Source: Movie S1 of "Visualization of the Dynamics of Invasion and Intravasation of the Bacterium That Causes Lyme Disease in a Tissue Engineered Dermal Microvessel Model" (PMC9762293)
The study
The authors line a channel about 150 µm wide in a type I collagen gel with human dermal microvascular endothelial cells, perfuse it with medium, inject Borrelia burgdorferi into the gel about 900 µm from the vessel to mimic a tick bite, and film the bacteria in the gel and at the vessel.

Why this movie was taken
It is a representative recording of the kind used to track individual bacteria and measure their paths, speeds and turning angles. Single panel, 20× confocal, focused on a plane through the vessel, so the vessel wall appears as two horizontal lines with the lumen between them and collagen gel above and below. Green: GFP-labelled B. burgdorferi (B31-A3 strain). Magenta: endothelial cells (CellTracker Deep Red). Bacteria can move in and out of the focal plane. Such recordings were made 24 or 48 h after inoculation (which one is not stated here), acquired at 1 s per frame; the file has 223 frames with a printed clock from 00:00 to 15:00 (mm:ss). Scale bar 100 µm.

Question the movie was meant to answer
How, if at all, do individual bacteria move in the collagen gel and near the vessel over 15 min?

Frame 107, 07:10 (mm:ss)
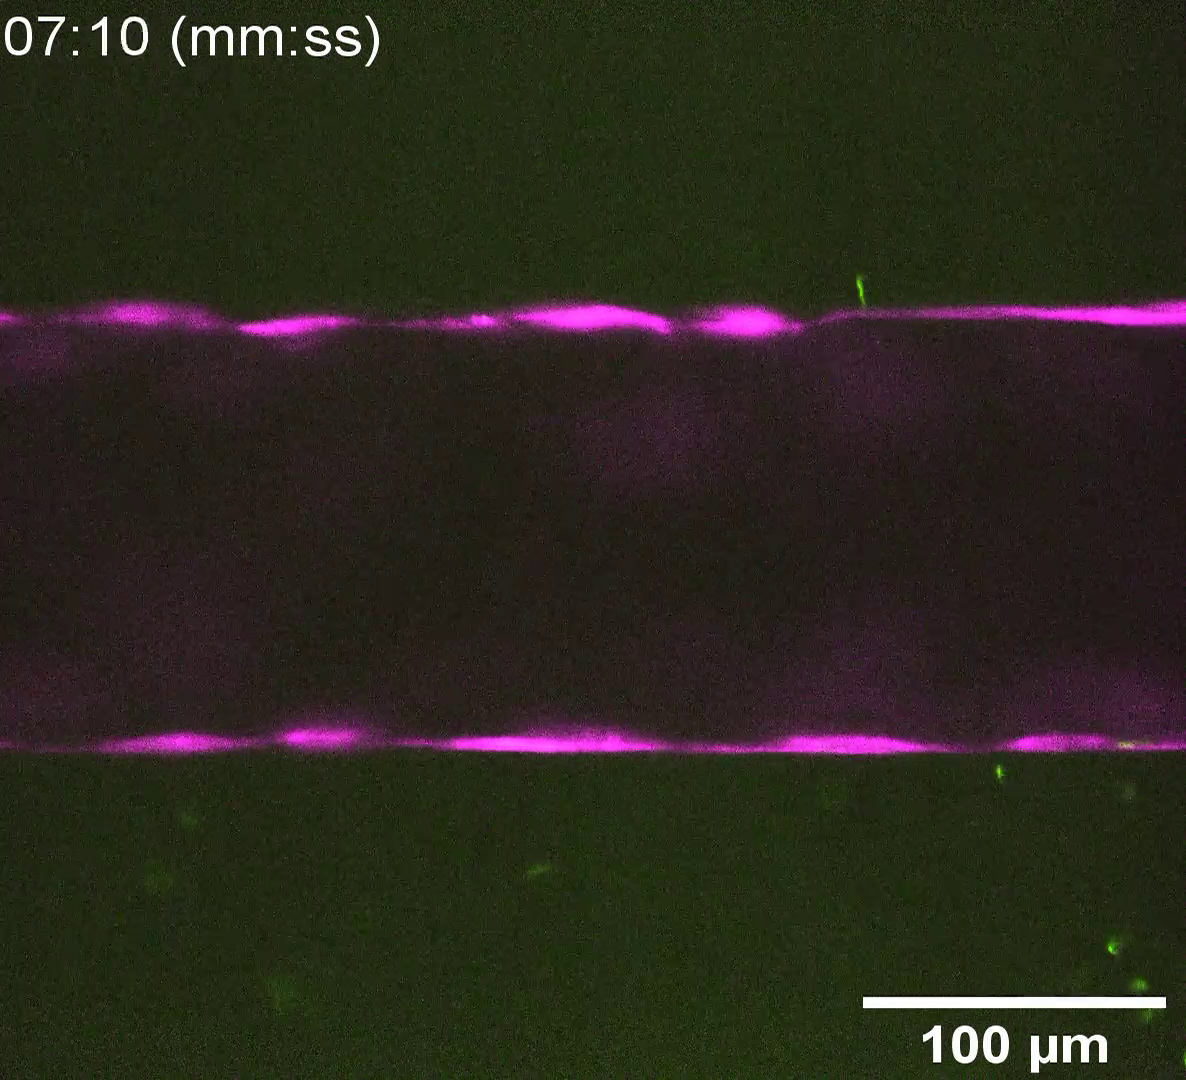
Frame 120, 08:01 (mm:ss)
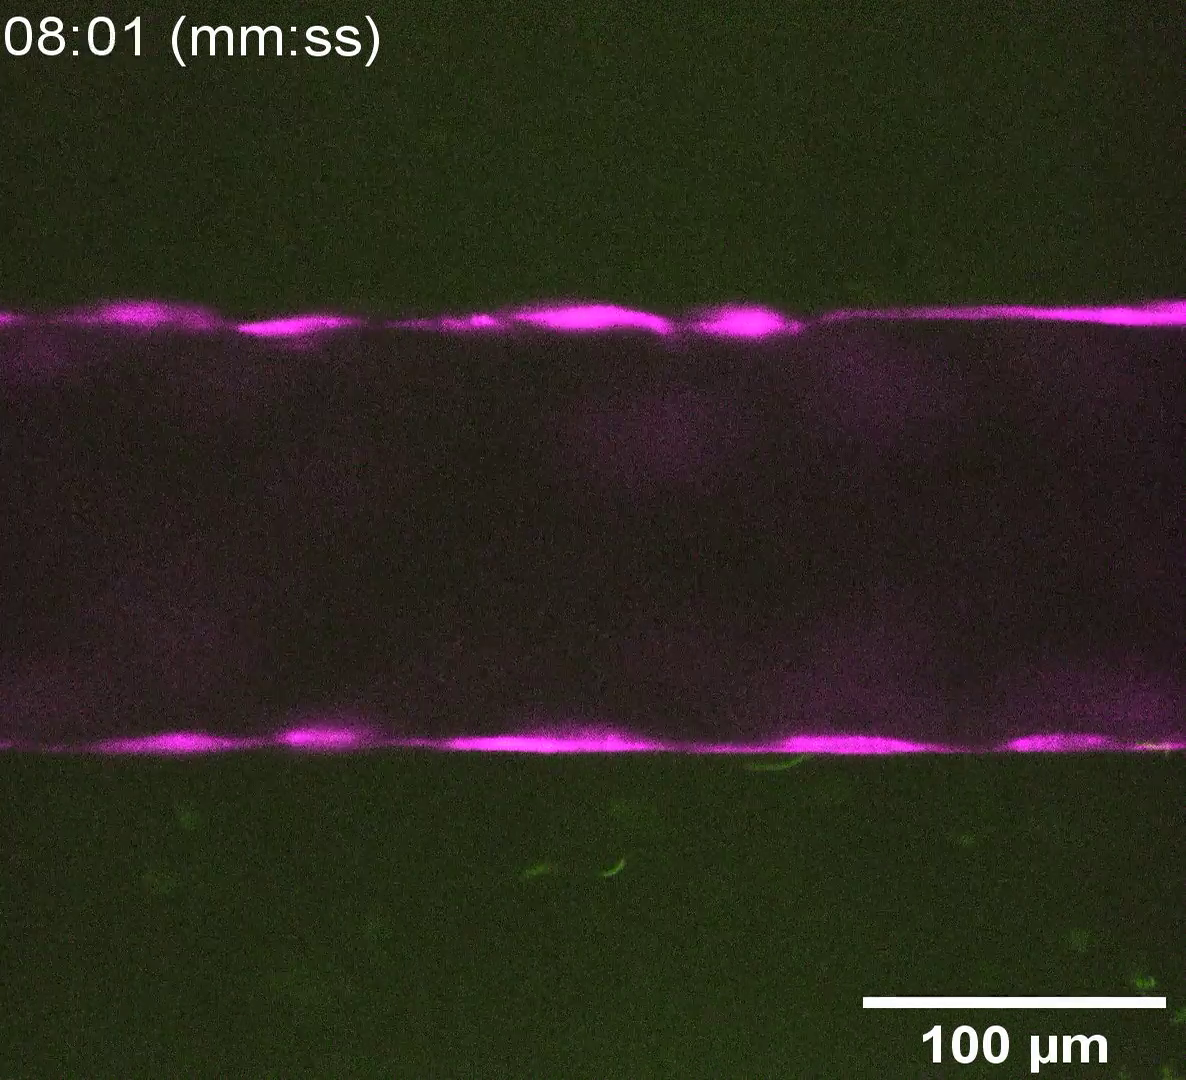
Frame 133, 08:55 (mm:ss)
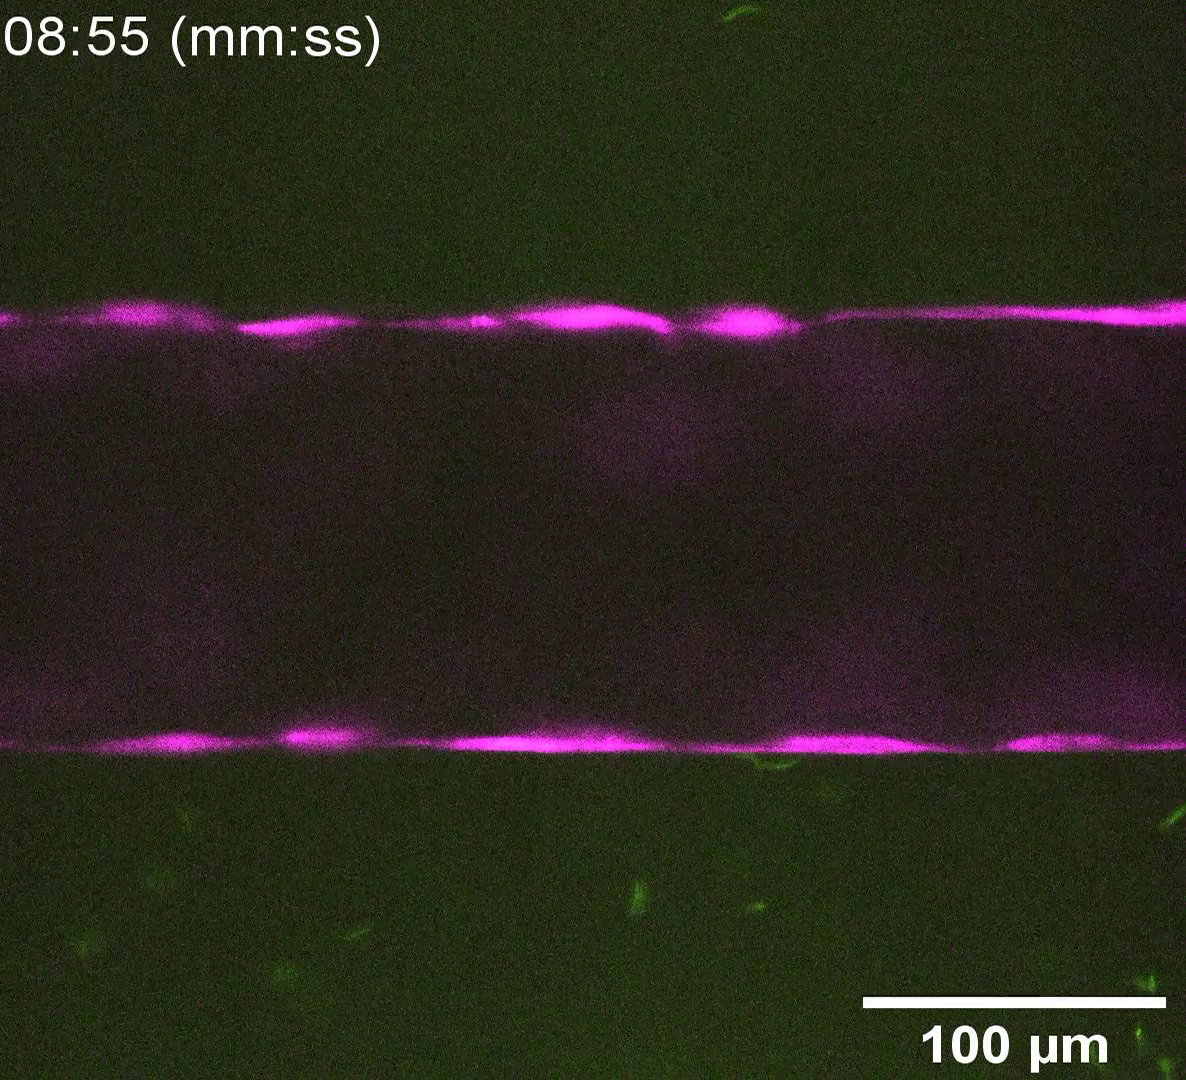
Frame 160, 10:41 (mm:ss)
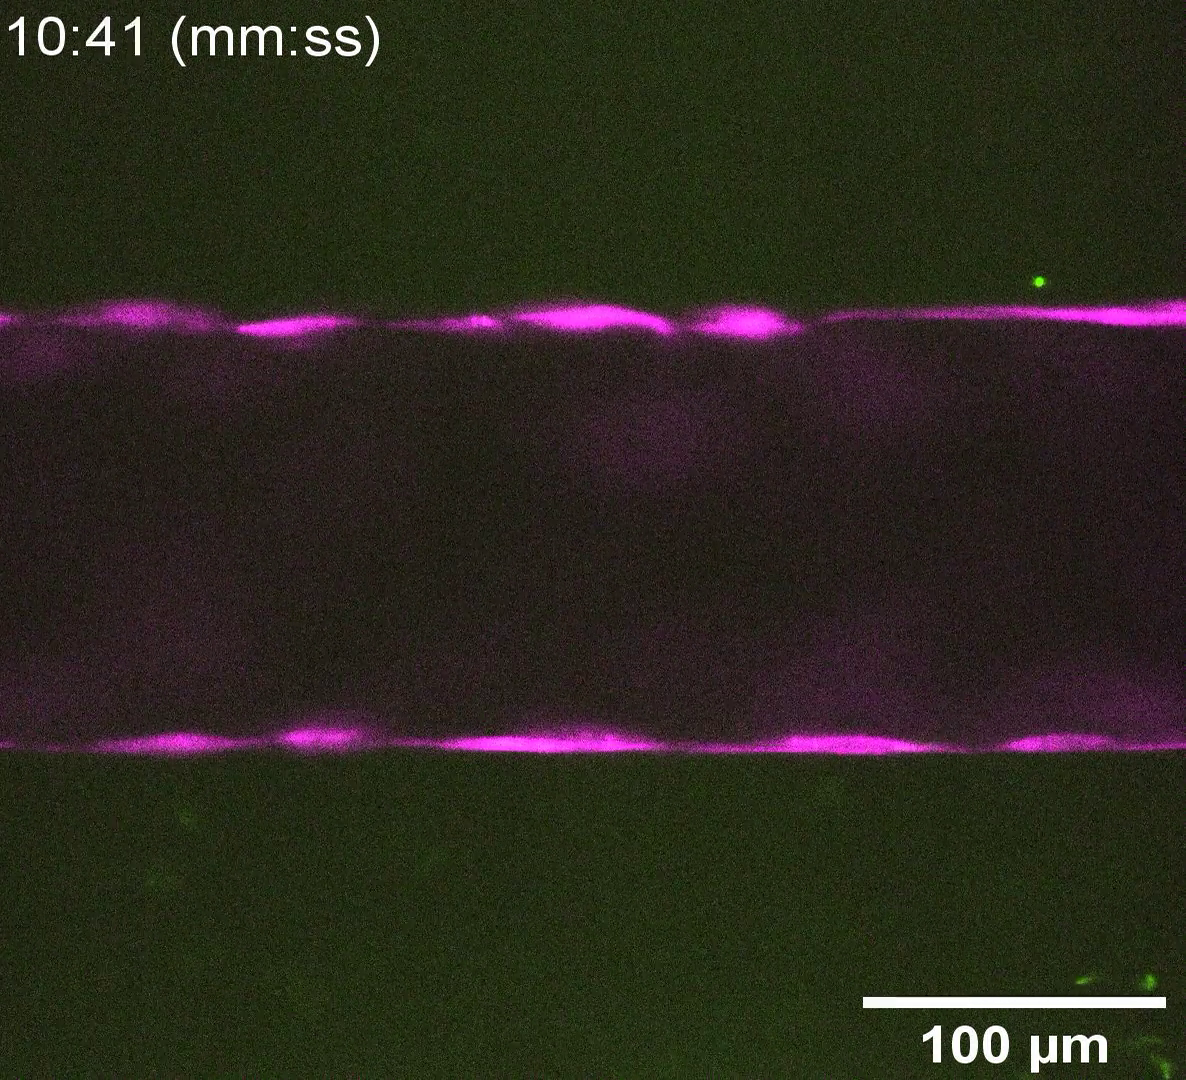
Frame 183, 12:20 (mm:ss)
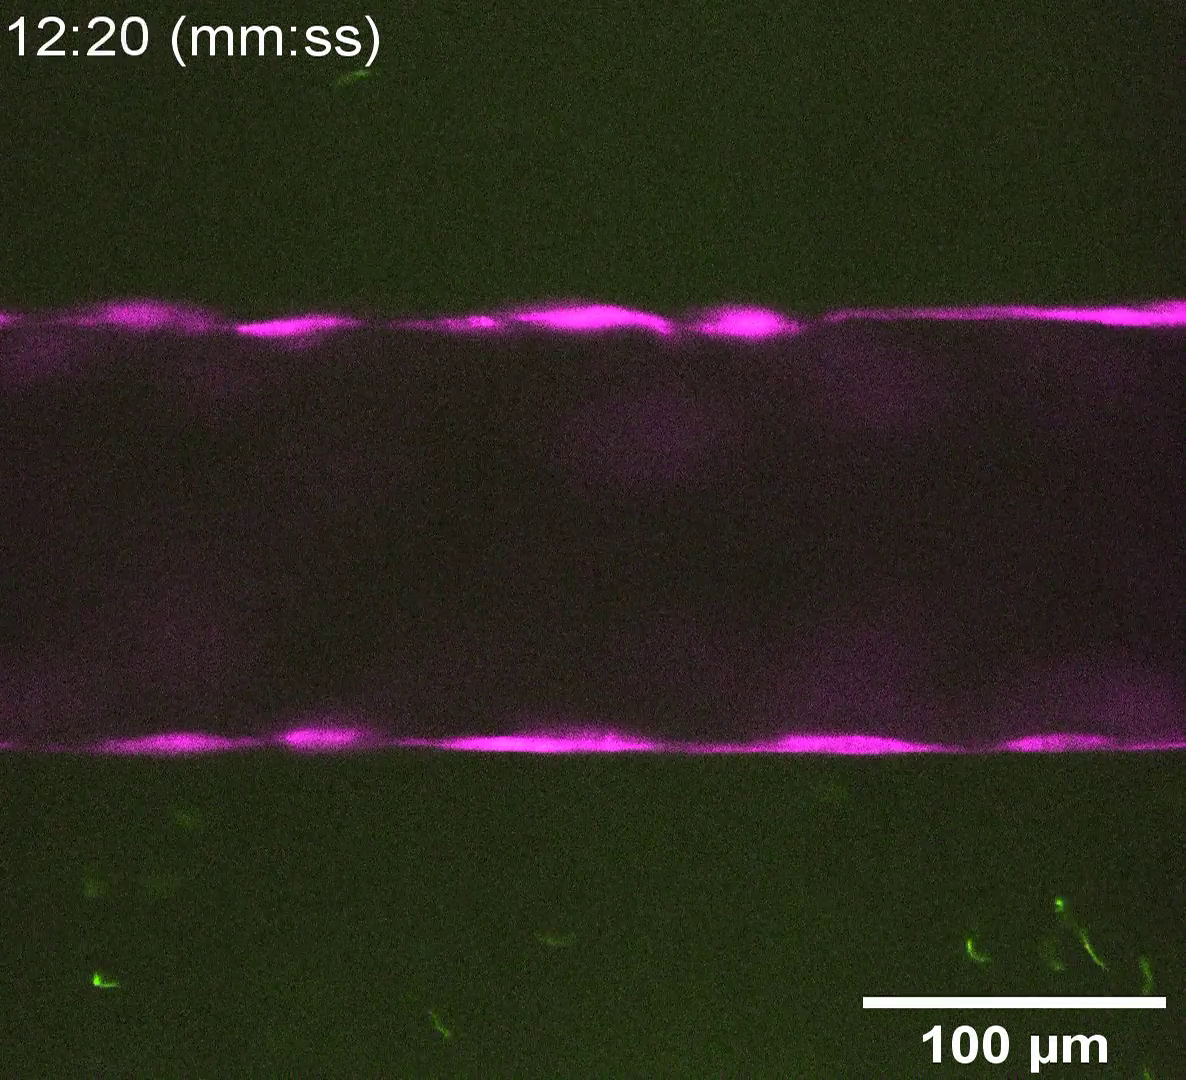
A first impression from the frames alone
A bacterium bowed against the wall doubles back, feeds itself into the endothelial outline and runs the length of one cell. Seen: one end reaches the thin stretch by about 09:10, the body folds, and by 09:35-09:50 all of it lies against the endothelial edge. GFP then moves about 37 µm along the cell by 10:10 at near 2 µm/s, similar to runs in the gel, and shifts from the gel side to the middle of the layer. Inference: the interface between endothelium and matrix, or a paracellular or intracellular route, may serve as a low-resistance track. The background describes motion in the gel and at the vessel but not swimming along the basal face at full speed. The signal is faint in the contact sheets and identity through the passage is probable, not certain.

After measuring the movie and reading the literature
Lyme bacterium folds, then glides along vessel cell
In a lab-made blood vessel, one Lyme bacterium bowed against the wall folds over, runs along a single vessel-lining cell and vanishes near its far end, and it had probably poked into the outline of that same cell a few minutes earlier and backed out again.

The compartment cannot be tested here: one plane, no junction or membrane label. What can be tested, the reader's event, is real, and it is one bacterium of six that linger on the lower wall.

A bacterium bowed in the gel has both ends at the wall from about 8:24-8:31. At about 9:10 one end lets go; the body folds into a hairpin at the thin stretch and lies along the wall. It then moves 38 µm along one cell in 20 s, 1.9 µm/s, with overlapping extents and peaks 7-17 noise SDs above background. It stalls near the far margin and is gone by 10:50. Drift, repeated frames and channel leakage do not explain it.

Its centre shifts from 0.4 µm outside the magenta basal edge to 1.9 µm inside. That alone does not place it inside a cell: of three other wall bacteria with usable profiles, two read 0.8 µm inside and one 1.8 µm.

The pixels also suggest an earlier chapter. From 4:40 an upright bacterium feeds into the same cell outline at x~880, while signal in the gel drops and signal in the layer rises; the signal leaves as the bowed bacterium grows out at x~810. This is weaker than it first looked. In a wider box the layer signal is only about 2-4 null SDs up and the gel signal is confounded by neighbours; the image is dim and broad, so its depth is unreliable; and a tail stayed on the gel side throughout. It was at most a partial insertion that was then withdrawn.

I favour motion under the cell or in a groove or overlap between cells. An invagination or transcellular pocket is possible because entry lies 25-30 µm from the nearest CellTracker minimum, but overlapping cells would look the same. A final crossing at the far margin is also possible; no body was seen in the lumen.

The low-resistance track is not supported. The paper finds parallel motion slower, and more often stationary, than perpendicular motion, and I obtained no usable gel speed.

The paper already reports and draws wall-parallel searching before junctional crossing (Movies S6, S7). Left as new is one fold and one-cell run, and one probable withdrawn insertion, close to internalisation and encasement described in fixed material. Fast z-stacks with VE-cadherin and a membrane dye would settle the compartment.

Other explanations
1. Membrane-bound invagination or transcellular pocket (about 15%). For: entry 25-30 µm from the nearest CellTracker minimum, mid-layer reading, precedents in print. Against: partial insertion only, the early visit is dim and broad (8.9-10.7 px against 6-7) so its depth is unreliable, overlapping cells look the same.

2. Luminal run, or final intravasation at the far margin (about 10%). For: last position is slightly luminal of the layer centre and close to the thin stretch at x~960-980. Against: run starts gel-side; no body seen in the lumen, though a washed-away one would not be.

3. Different bacteria entering the plane (about 5% for frames 137-161; about 15% for the earlier visit). Against: overlapping extents and adjacent hand-over.

4. Artefact of leakage, drift, compression or repeated frames (<2%).

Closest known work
Nearest: PMC9762293 (source, opened). Same model, same wall-parallel search (Fig S5c,d,f). Left as new: one hairpin reversal with a one-cell run, and one probable partial insertion over a thick cell region that ended back in the gel.

PMC11792520 (passages opened): entry into dermal microvascular cells away from junctions with internalisation; fixed-cell counts, no run or retreat filmed.

PMC12546650 (passages opened): volume EM in mouse skin; lengthwise alignment, then stepwise encasement by lymphatic endothelium; static.

PMC2408724 (passages opened): intravital; bacteria translate back and forth near vessels and reciprocate while escaping blood, mostly at junctions; opposite direction.

PMC12061299 (one passage opened): brain microvessel extravasation; nothing closer found.

PMC7419657 (search result only): Leptospira crawling on kidney cells.

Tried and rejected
First kymograph background (frames 85-103) hid the early phase because the bacterium was already there; redone. Gel speeds by nearest-neighbour linking mixed static and moving objects (median 1.1 µm per interval) and were dropped. Clean GFP mass balance in a wide box: failed. Depth as proof of being inside a cell: weakened by other wall bacteria reading inside too; bacteria A and B had profiles too broad to use. Full insertion in the early visit: rejected, tail outside. CellTracker dimming: none. Luminal signal after disappearance: none.

